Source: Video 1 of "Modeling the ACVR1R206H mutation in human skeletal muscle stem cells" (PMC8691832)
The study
The authors study how the ACVR1 R206H mutation, which causes fibrodysplasia ossificans progressiva (FOP, a disease of bone forming inside muscle), affects human muscle stem cells. They use primary cells from donors, and muscle cells made from induced pluripotent stem cells (hiPSCs) of control and FOP subjects without adding transgenes.

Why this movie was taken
It is part of checking what the hiPSC lines produce in the skeletal muscle differentiation protocol, which runs for about 50 days on Matrigel in a series of defined media. This movie shows the control line 1323-2, made from fibroblasts without the FOP mutation; a companion movie shows an FOP line. It is a single greyscale transmitted-light view of living cells, with no fluorescent marker and no labels in the frames. The exact culture day, frame interval, playback speed and scale are not given. Many frames in the file are repeats (about 58 of 133 are distinct).

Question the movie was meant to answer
What do the cells in the differentiated control culture look like, and do any of them move or change shape during the recording, where and in what pattern?

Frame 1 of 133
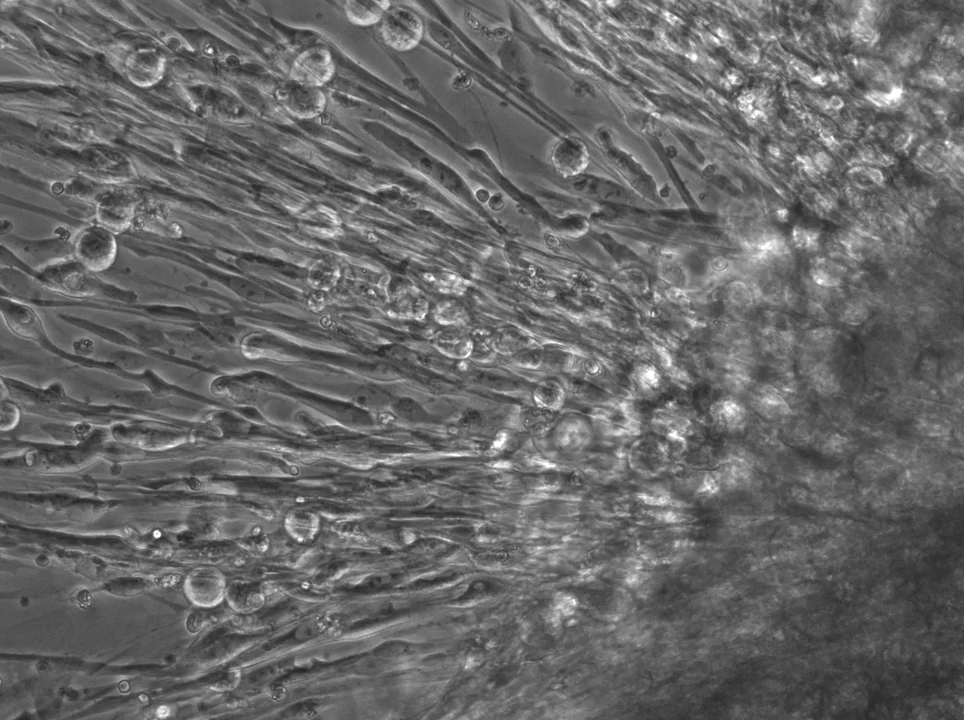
This culture is building human skeletal muscle from pluripotent stem cells without the FOP mutation. In such protocols, cells pass through mesoderm-like and myogenic progenitor stages; myoblasts then align and fuse into multinucleated myotubes, while some progenitors stay unfused and other lineages often persist beside them. A mature myotube shortens when membrane depolarisation releases calcium from the sarcoplasmic reticulum, letting myosin pull on actin in the sarcomeres; immature myotubes often do this spontaneously, without nerve. Movement here would therefore test whether the control line makes working contractile muscle, and whether neighbouring fibres act together.

At this moment the culture is well advanced and strongly organised. Long, slender cells lie nearly parallel and converge on a thick, multilayered mass too dense to resolve singly, so tension in one fibre could be passed to its neighbours and the mass. Several thicker cells with blunt, swollen ends are probably myotubes, but nuclei and striations are not clear enough to prove fusion, and thinner ones could be myoblasts or fibroblast-like cells. Rounded, refractile cells sit on the bundles, with granular fragments nearby; these are probably detaching or dying cells, or retracted myotubes, though some could be dividing. A single frame cannot show contraction.

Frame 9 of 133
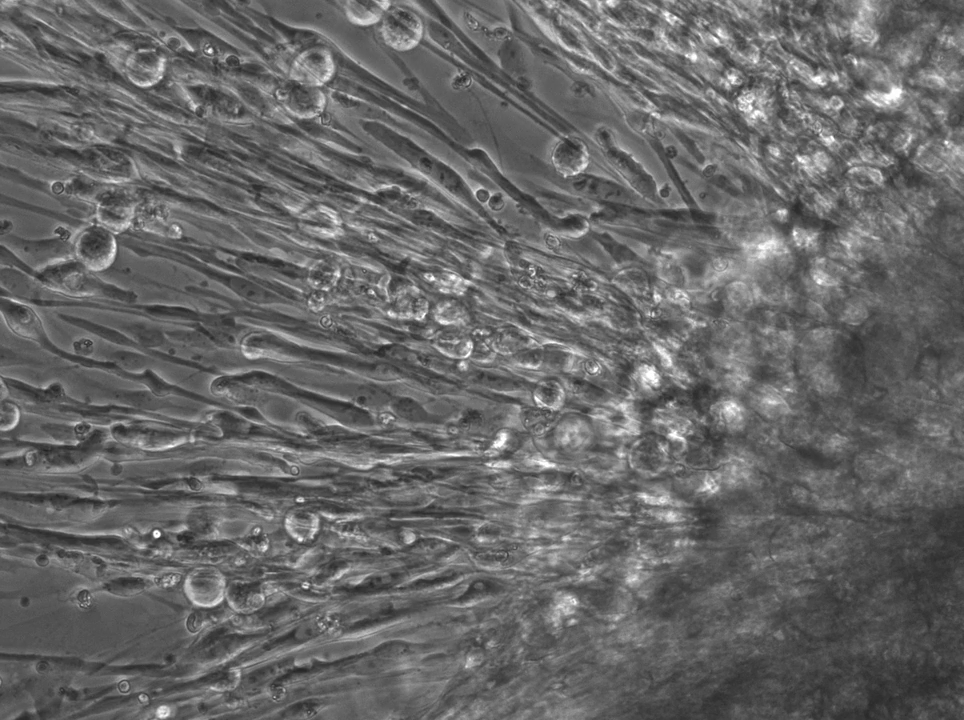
One outlying fibre, far from the mass, changes length over this interval, so not all the visible cells are at rest. Early on, the part nearer the mass moves inward while the part farther out moves away from it, so the stretch between them lengthens by about 2%, and it then holds that length. A fibre that was already shortened when the movie began and then relaxed would do this; passive stretch by an unseen neighbour is the alternative. The large rounded cells around it stay put, so drift does not explain it.

At the margin of the dense mass, the inner end of one bundle and the tissue just below it are displaced slightly and mostly come back by the end. Buried fibres are probably pulling weakly on what lies above them, although a height change in such thick tissue could contribute. The blunt-ended probable myotubes elsewhere keep their positions, which does not show that they cannot contract, since immature myotubes can rest between spontaneous twitches.

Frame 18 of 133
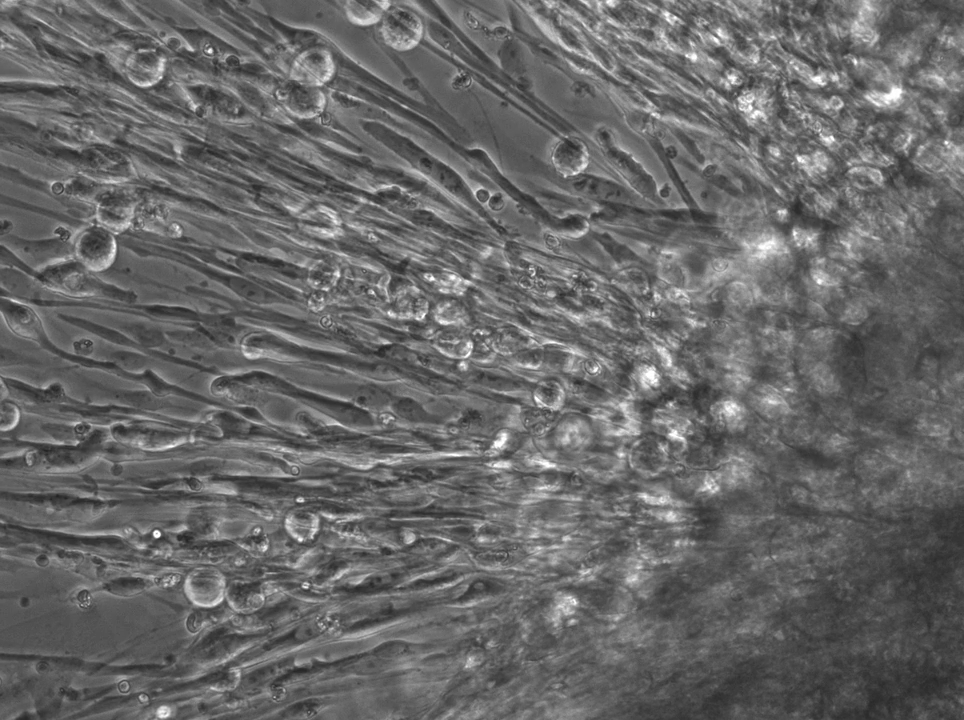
The outlying fibre that lengthened at the start now shortens, giving the culture its first clear contraction. By the end of the interval its two ends have moved toward each other, by two to three percent of the stretch between them, and both are back almost exactly where they lay at the beginning of the movie. Opposite movement of the two ends is what a fibre pulling on its own attachments produces; drift, focus change or a passive tug from one side would not give it. It also makes relaxation the better reading of the earlier lengthening. Calcium release acting on assembled sarcomeres is the likely cause, though neither is visible.

The rest of the culture is quiet. The tissue at the mass margin settles a little further from its earlier small displacement, and the other slender cells, probable myotubes and rounded cells keep their lengths and spacing. The activity is therefore confined to one fibre, with little force reaching its neighbours.

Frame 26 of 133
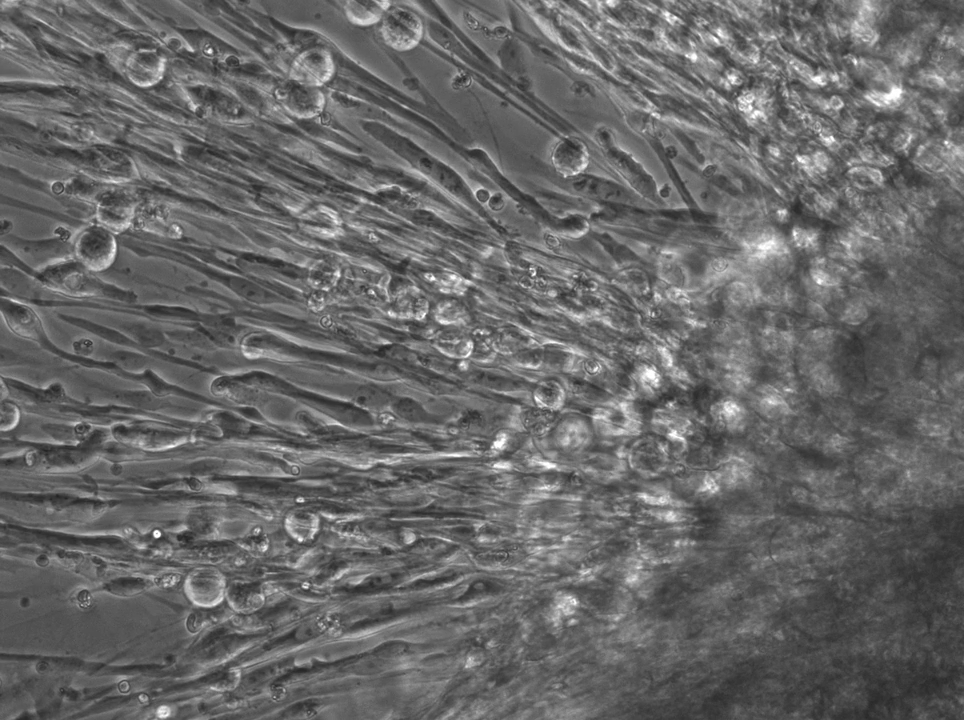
The twitch of the outlying fibre is over within this interval, and a second outlying fibre contracts by its end. The first fibre's ends move apart again to their resting positions, completing a contraction and relaxation. Then, beside a pair of large rounded cells in a neighbouring outlying bundle, the mass-facing end of another fibre moves outward while its far end moves slightly inward, a shortening of about 1%. The large rounded cells next to it hardly move, so the pull stays in one fibre.

Activity also begins near the mass. In a third bundle, a thick, blunt-ended probable myotube at the outer end moves slightly inward, and the bright cluster at its inner end shifts slightly outward and sideways. The tissue at the mass margin rearranges at the same time. These shifts are small, but opposite movement at the bundle's two ends suggests a weak contraction along it. Fibres in separate bundles are acting at different moments, as expected if each is activated on its own.

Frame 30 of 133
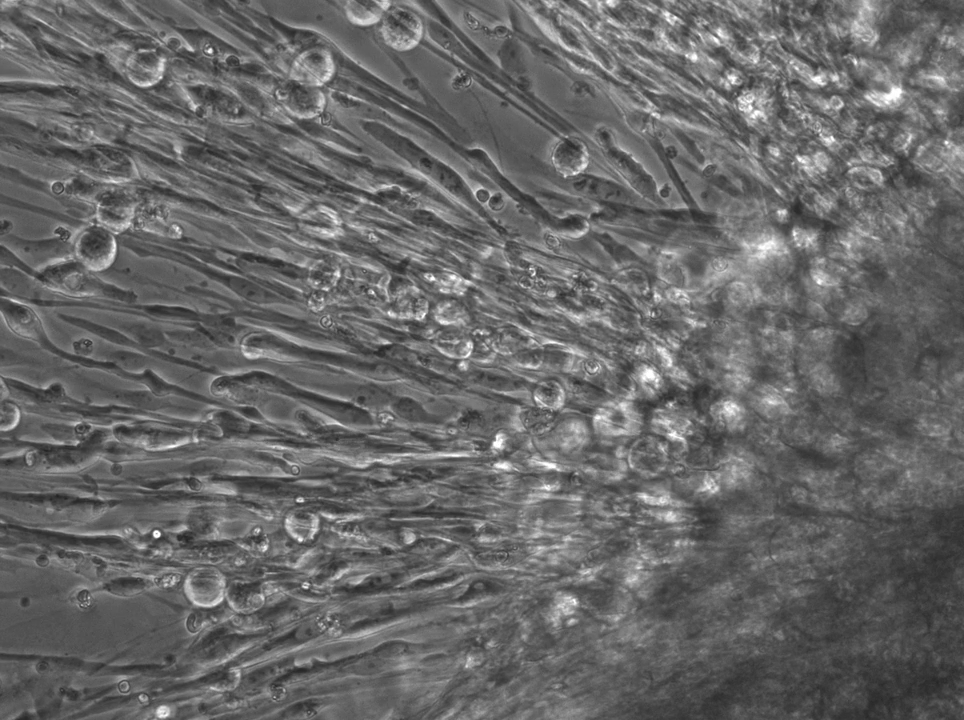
A probable myotube in the bundle leading to the bright cluster now contracts clearly, and the shortening can be seen. The thick, blunt-ended cell at the bundle's outer end moves toward the mass, while the bright cluster and the slender tissue at the inner end move outward to meet it. The stretch between them shortens by about 1%. Convergence from both ends places the force within the bundle, probably in a fibre running between these points, and argues against stage drift or a pull from the mass alone. Myosin pulling on actin after calcium release is the likely engine.

The rounded cells on the nearby mass margin are carried along or tilted: the bright centre of the large blurred one becomes less distinct and its mass-facing neighbour looks broader, while tissue just below shifts inward. Their contrast could also reflect a change of height. Meanwhile the outlying fibre beside the paired rounded cells has relaxed, so the two fibres are out of step. Most other cells keep their length.

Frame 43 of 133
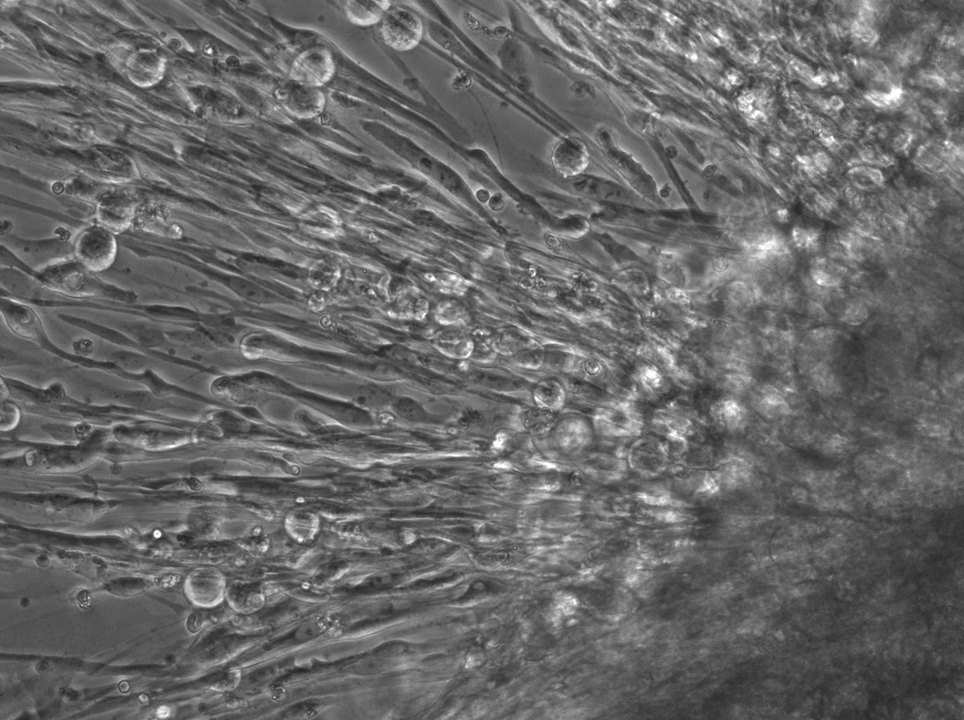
The contracting bundle relaxes, twitches a second time and partly relaxes again within this interval. The blunt-ended cell at its outer end first returns most of the way, then is drawn toward the mass farther than before, as the bright cluster moves outward to meet it; this second shortening is about 1.5% of the distance between them. By the end both have come roughly halfway back. Repeated, reversible convergence of the same two points identifies a fibre that is activated more than once and stretched back by its elastic surroundings, rather than a slip or detachment.

The rounded cells on the margin behave differently. The altered contrast of the large cell and its mass-facing neighbour persists while the fibre relaxes and begins to fade only at the end, so they probably report a slower tension or height change rather than each twitch.

Late in the interval a bright rounded cell farther along the margin is pulled into the mass, and the outlying fibre beside the paired rounded cells shortens again. At least three sources are now active.

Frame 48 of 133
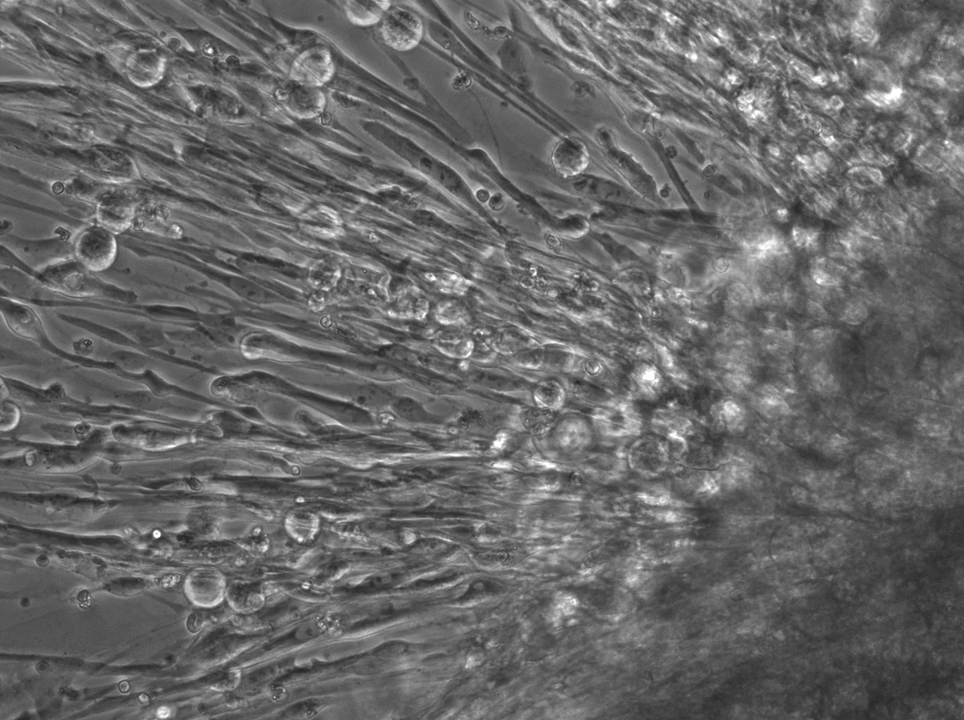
Force at the mass margin now acts on a second bundle, while the fibres that were active before are relaxing. In the bundle across from the repeatedly twitching one, the slender fibres and the small cells among them shift toward the mass, most strongly close to it. At the same time the bright rounded cell at the margin, which had been drawn inward, moves back out, so tissue on the two sides of this point approaches. A fibre crossing the margin is probably shortening there, although recoil of the bright cell from its earlier pull would add to the same pattern.

The blunt-ended cell and the bright cluster of the first bundle return nearly to rest, and the outlying fibre beside the paired rounded cells lengthens again. The large rounded cell on the margin and its mass-facing neighbour also regain much of their earlier contrast, consistent with the local tension there easing. Activity has therefore passed from one group of fibres to another rather than rising everywhere together.

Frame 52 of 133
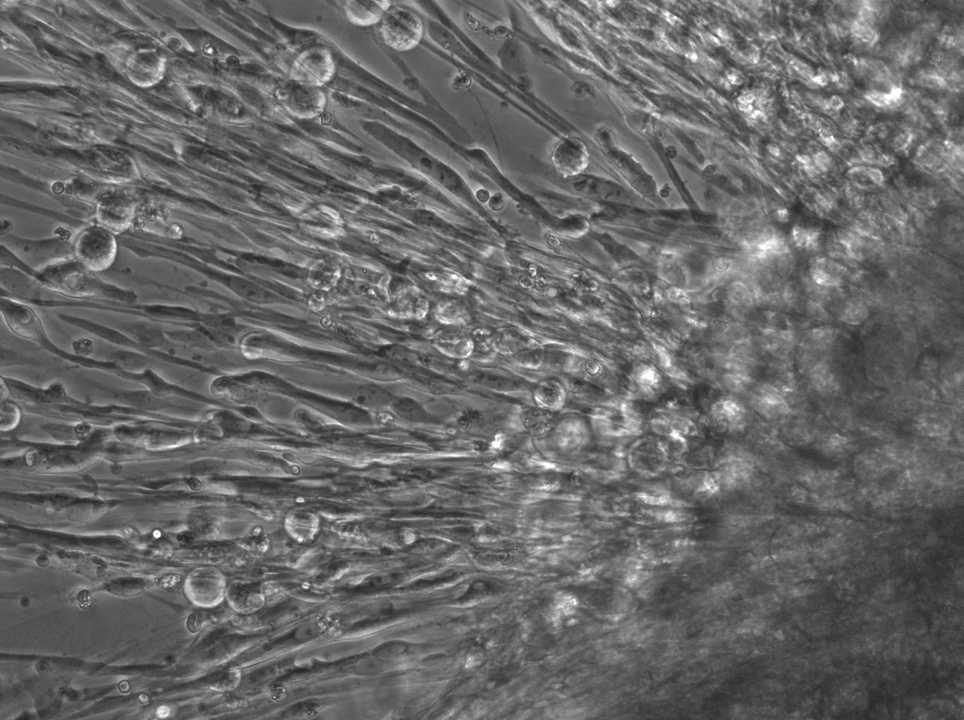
Two bundles contract in the same interval, the widest activity so far. In the first, the blunt-ended probable myotube at the outer end is again drawn toward the mass while the bright cluster and the large blurred rounded cell move outward, a shortening of about 1.4% between its outer cell and the cluster. In the second, cells well out along the bundle move inward as its inner end moves outward and sideways, a shortening of about 1%. The bright rounded cell at the margin also moves outward with this inner end, so the fibres are probably pulling it out of the mass.

Another piece of tissue far out, roughly in line with the second bundle, moves inward at the same moment. It may belong to one very long fibre or to a second fibre activated together with it. Shared timing could mean that excitation or stretch spreads, but the two bundles have also acted separately, so chance coincidence is possible. The clear-edged rounded cell and most other probable myotubes stay almost still, which rules out drift.

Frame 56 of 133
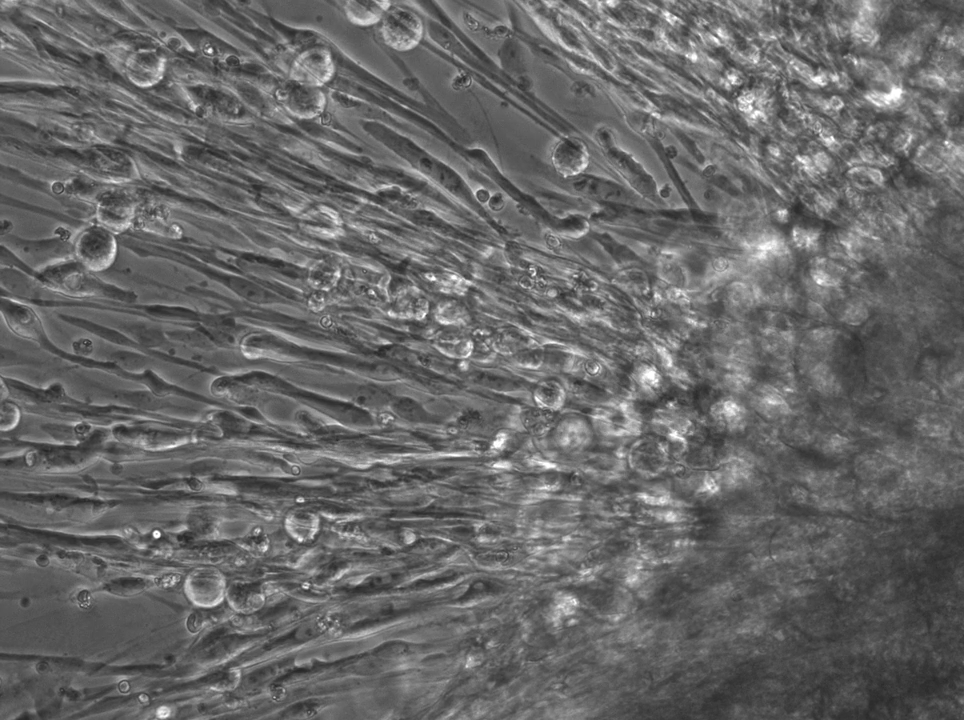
Both contracting bundles relax together. In the first, the blunt-ended outer cell moves back out and the bright cluster and large blurred rounded cell move back toward the mass. In the second, the outer cells and the inner end separate again, and the bright rounded cell returns toward the mass. The tissue far out that had moved with the second bundle also recovers. Myosin has probably released actin as calcium was taken back up, and the stretched neighbours and matrix have pulled the fibres to length.

The recovery is nearly complete for the cluster and the second bundle, but the blunt-ended cell is still somewhat inward of its starting place, so part of the first bundle may retain tension or relax more slowly. This return completes a third twitch of the first bundle and shows that the rounded cells on the margin ride passively on the tissue beneath them. Nothing slips or tears, so the fibres and their attachments withstand these contractions.

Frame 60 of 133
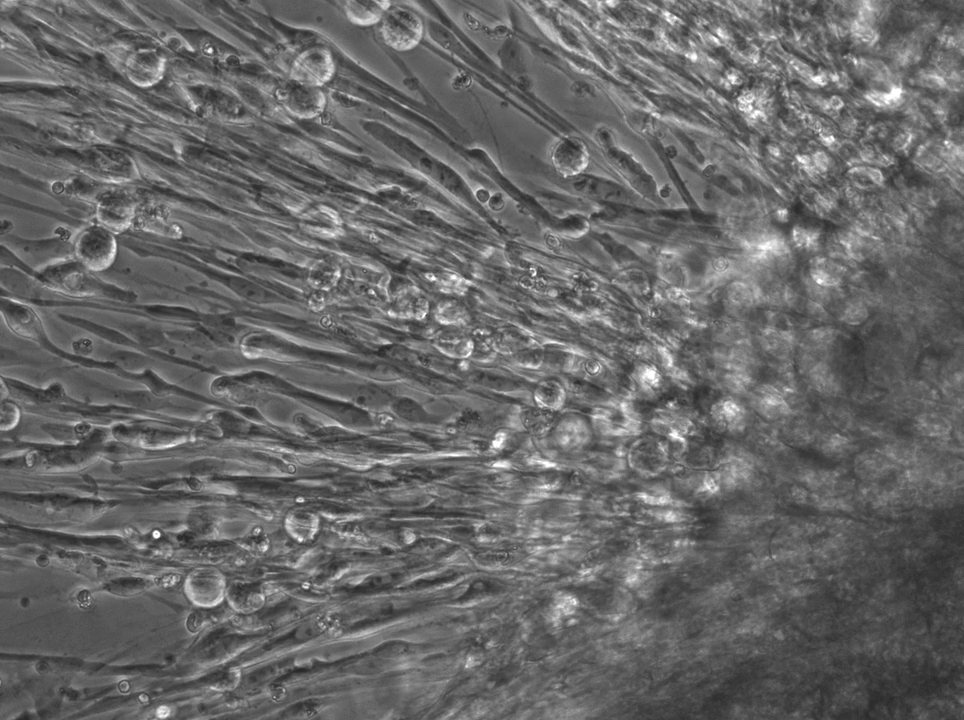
The first bundle is now pulled outward as a whole, probably by a different fibre from the one that twitched before. A small rounded cell well out on the bundle moves away from the mass about four times as far as the bright cluster does, and the tissue beside it moves outward and sideways. The blunt-ended cell farther out moves outward too, instead of inward as in the earlier contractions. Displacement that is large in the outer bundle and fades toward the mass fits a pull anchored farther out, with force lost along compliant cells and matrix.

Continued relaxation of the earlier twitch could explain the outward return of the blunt-ended cell, but not the movement of the small rounded cell, which had stayed almost fixed during those twitches. Neighbouring bundles and their blunt-ended probable myotubes hardly move, so stage drift is unlikely. One bundle therefore probably contains several fibres that can shorten separately and load different stretches of it.

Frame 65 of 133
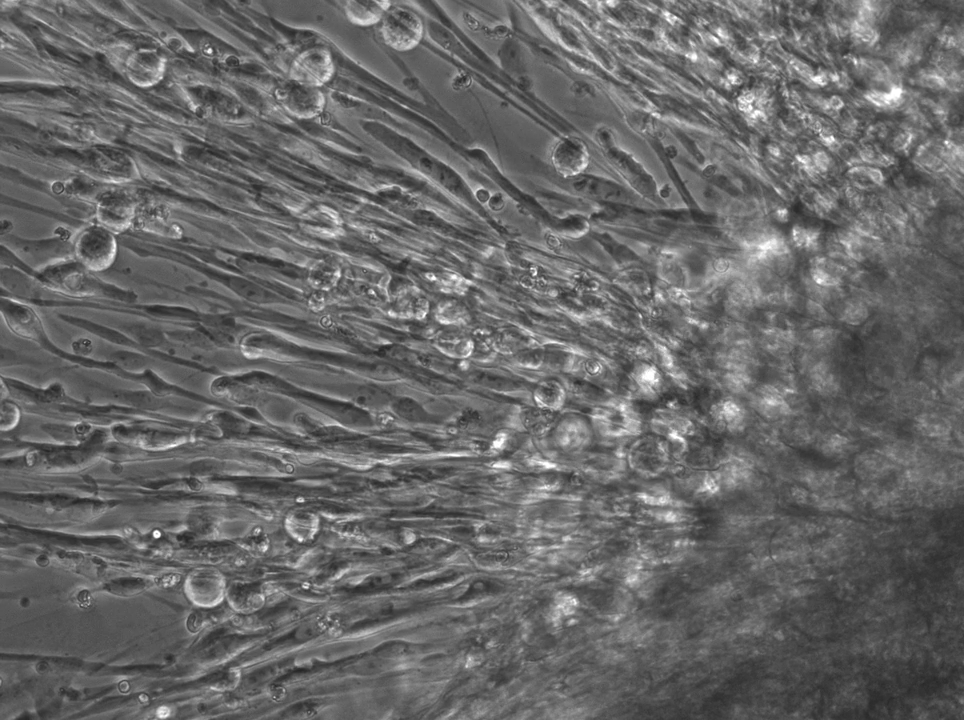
Fibres in several bundles change tension here, with no common timing. In the first bundle the small rounded cell is drawn still farther out, its largest displacement so far, while the bright cluster moves back toward the mass. Tissue near the bundle's outermost end moves slightly inward, so the outer stretch is closing from both sides, as expected if a fibre there is still shortening.

In the second bundle the slender fibres near the mass shift inward again and stand out as sharper, straighter lines. All the tracked cells there move the same way, so this bundle is probably being pulled or straightened from inside the mass rather than shortening between its own ends. A height change may add to the sharper lines.

Far from the mass, the outlying fibre beside the paired rounded cells shortens for a third time. Because one bundle's inner end recovers while another is pulled in and a remote fibre twitches, separately activated fibres explain the pattern better than one source driving everything.

